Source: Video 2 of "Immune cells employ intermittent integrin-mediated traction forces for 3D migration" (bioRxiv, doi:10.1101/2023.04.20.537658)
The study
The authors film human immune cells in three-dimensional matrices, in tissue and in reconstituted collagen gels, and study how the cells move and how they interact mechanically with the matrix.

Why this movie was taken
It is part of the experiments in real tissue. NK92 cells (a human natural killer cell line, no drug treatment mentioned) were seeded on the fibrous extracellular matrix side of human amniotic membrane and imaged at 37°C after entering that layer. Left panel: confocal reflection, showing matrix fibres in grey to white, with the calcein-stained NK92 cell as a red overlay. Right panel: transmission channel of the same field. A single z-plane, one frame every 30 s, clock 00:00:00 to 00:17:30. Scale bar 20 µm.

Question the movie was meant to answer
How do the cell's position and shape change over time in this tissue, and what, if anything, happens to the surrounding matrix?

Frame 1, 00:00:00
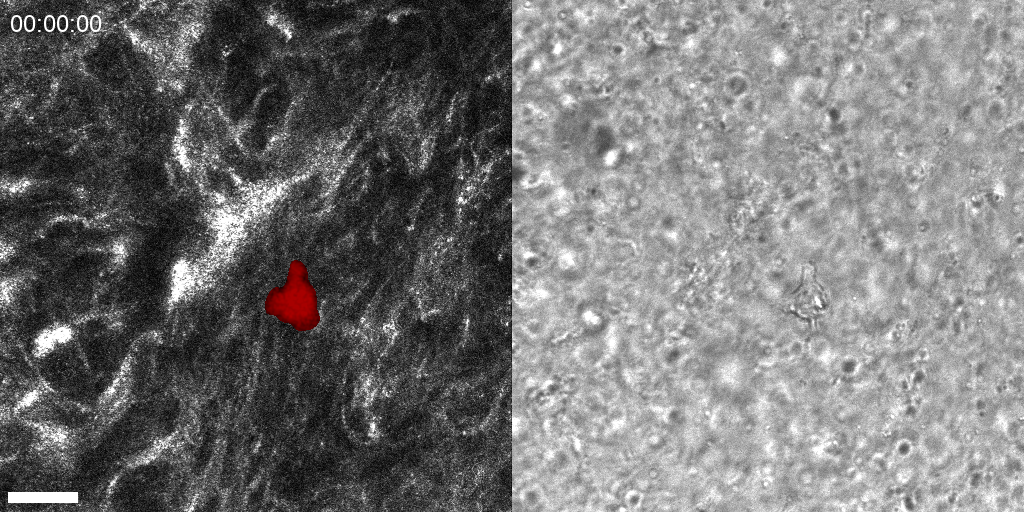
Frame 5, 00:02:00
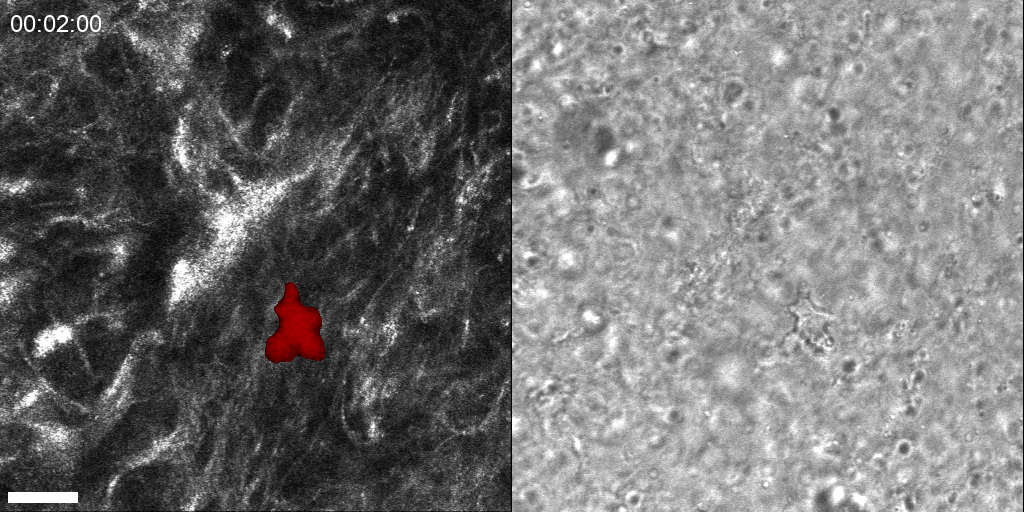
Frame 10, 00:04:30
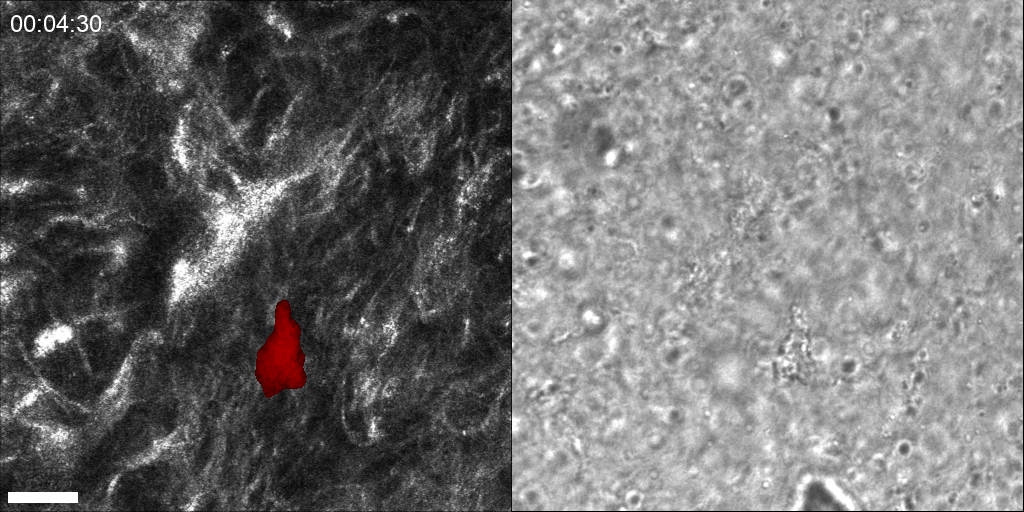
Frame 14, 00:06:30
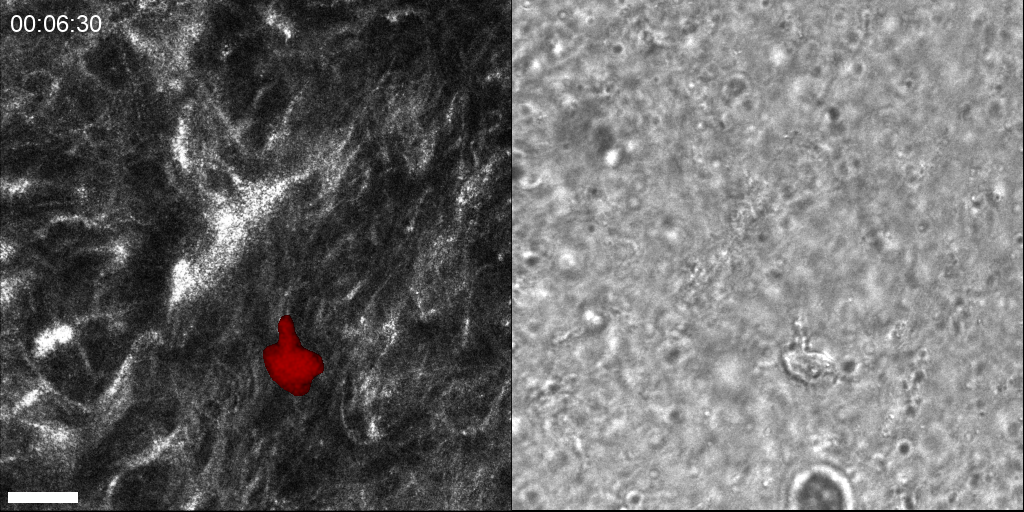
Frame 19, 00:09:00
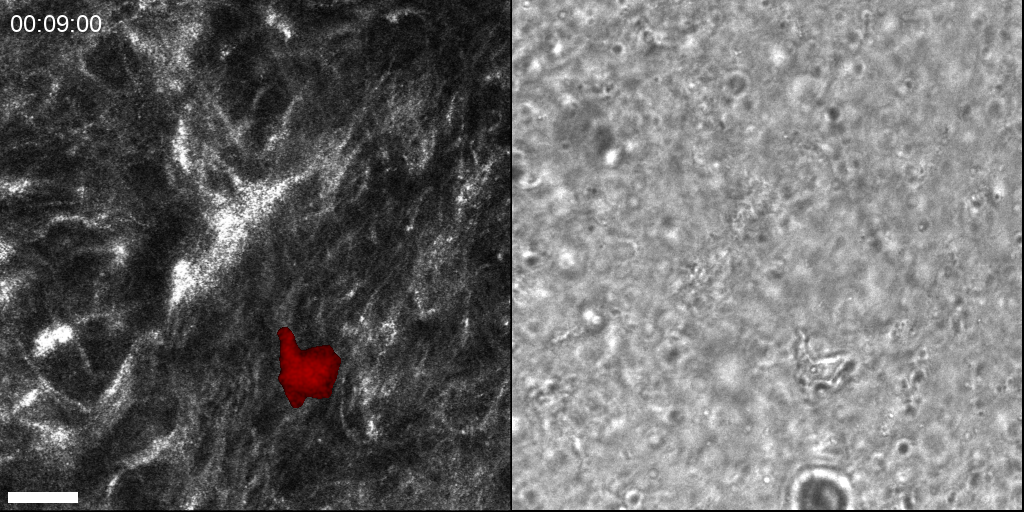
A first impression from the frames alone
The same cell seems to switch from low-traction running to high-traction pulling only after it stalls. Seen and noted: at 00:00-04:30 the cell moves 3-4 µm/min with no coordinated fibre shift above about 0.2 µm. Fibre displacement begins around its shortening and stall at 05:00-06:30 and grows while net travel is small. So speed and matrix deformation are roughly opposed in time. Inference: pulling may be a conditional rescue mode triggered by confinement, for example by nuclear or cortical compression raising myosin activity, rather than the normal drive for movement. Established: confinement can raise cortical contractility in other cell types.

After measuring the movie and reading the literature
Immune cell pulls on tissue after it slows
In 2 of 4 cells measured, one of them in this movie, a human natural killer cell slowed and then, or at the same time, pulled nearby fibres inward; the authors already report this as a main result, the other two cells did not follow the order, and what triggers the pull was not tested.

The tests that would show a conditional rescue mode cannot be run here: there is no pore or stiffness measure, no myosin, calcium or nuclear marker, and one z-plane. The test that could be run, the order of slowing and pulling, held in 2 of 4 cells and failed in 2 of 4.

In this movie the killer cell runs at about 4-5 µm/min for three and a half minutes and drops below 2. Net inward movement of fibres is indistinguishable from zero over the first five and a half minutes, then climbs to about 0.58 µm at 14:30, roughly nine null standard deviations above random positions in the same field. Slowing leads the sustained pull by about 1.5 minutes, though slight inward motion during frames 8-11 already exceeds the null. At 15:00-16:00 the fibres ahead spring forward and one step reaches 9 µm/min; the summed radial measure of that release stays just inside the null.

Two parts of the claim fail. The fast phase is not mechanically silent: in the first 90 seconds fibres move 0.3 µm away from the cell at both ends, and between 03:00 and 05:00 those ahead go 0.25 µm forward, beyond far-field boxes and at other window sizes. Step amplitude is alike in both phases (0.158 and 0.173 µm). And speed and pull are not simply opposed: at 13:00-14:30 the cell advances 4.9 µm while pulling strongly; the correlation is -0.51 with p 0.057.

Elsewhere, Video 4's expanded NK cell in collagen slows and pulls almost together. Video 1 pulls while moving fast and then stalls. Video 3's central cell has the opposite sign.

The paper already plots running, slowing and pulling for Video 1's cell (Fig. 1f-i; checks, identified), reports that expanded NK cells raise traction when slower, and proposes steric hindrance as the trigger.

Compression-to-myosin signalling is untested in every cell counted, and this cell is not narrow at its stall. Related mechanisms are published: cPLA2, compression-triggered pushing, stretch and recoil.

Commitment: a burst after slowing in this cell, about 70%; stall as its trigger, about 35%; compression signalling, about 10%. Only the outward and forward fibre motion, in one cell, was not found in the passages read, and it may be elastic release or drag.

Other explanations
1. The cell cycles between pull and release, and the movie opens at the end of an earlier pull. For: outward dipole in frames 1-4 (+0.30/-0.36 µm) during fast running, as in Video 1's fast release (+0.56 to 0.70/-0.40 to -0.51 µm, frames 32-36). Against: earlier frames are missing; outward motion could be pushing. About 35%; compatible with the descriptive explanation.

2. Pulling causes the stall by anchoring the cell. For: Video 1's order; slight inward motion already in frames 8-11 here. Against: sustained pull follows slowing here. About 20%.

3. Slowing and pulling share a cause or coincide by chance. For: correlation p 0.057, 2 of 4 cells. Against: paper's population data. About 20%.

4. Early region stiffer, hiding equal traction. For: the paper says HAM local mechanics cannot be quantified. Against: early fibres move 0.3 µm, and the sites are only about 17 µm apart. About 10%.

5. Out-of-plane motion hides early traction. Single plane, cannot be excluded; correlation stays 0.95-0.97. About 10%.

6. Drift or segmentation artefact. Rejected: drift at most 0.04 µm per step, shift control recovered, pull sum about 9 null SD and 3 times the null's 97.5% point.

Rivals 1-5 overlap and do not sum to one.

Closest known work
Nearest: source preprint 10.1101/2023.04.20.537658 (opened, passages): same behaviour, same interpretation, same video set. Left as new: only the outward then forward fibre motion while running, seen clearly in 1 cell.

PMC6414652 (opened, passages): slingshot migration. Same: near-stationary matrix stretch, then recoil with rapid translocation. Differs: mesenchymal cells on synthetic fibres, trailing-edge adhesion failure.

PMC12307229 (opened, passages): dendritic cells; compression triggers a central actin pool that pushes outward and displaces collagen. Same: confinement-triggered force, leukocyte pushing on matrix. Differs: pushing, not pulling; no stall-then-pull timing in the passages read.

PMC12889812 (opened, passages): zebrafish neutrophils push and pull on epithelial cells. Same: both force signs. Differs: cell-dense epithelium in vivo.

PMC12785203 (opened, passages; review): nuclear compression activates cPLA2 and raises contractility, immune cells included; linked there to fast amoeboid movement, not to a pulling burst on matrix.

PMC4328143 (abstract only): contractility-triggered switch to fast amoeboid movement, the opposite outcome.

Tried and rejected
- Drift or focus artefact: rejected.
- Convergence by chance: rejected for frames 12-29 against 200 random centres; the release at frames 31-32 is not outside that null.
- Width as trigger: r 0.16 here, 0.09 in Video 1.
- General anti-correlation of pull and speed: not established. Main -0.51, p 0.057; Video 1 -0.35, p 0.11; Video 3 +0.49 with a different step-speed measure.
- Cumulative deformation from frame 1 as sole measure: includes noise (0.25-0.38 µm in frames 2-13), so direct frame pairs were used.
- Push before pull as a rule: failed in Video 1.
- Positive control: Video 4, captioned amoeboid then pulling after 5 min; pull found at 06:00-06:30, release about 08:00. Its convergence fluctuates in sign (-0.075 at 05:30, +0.046 at 04:00 while fast), and no random-centre null was run for Videos 1, 3 or 4. Video 3 holds several cells, so its convergence may be mixed.

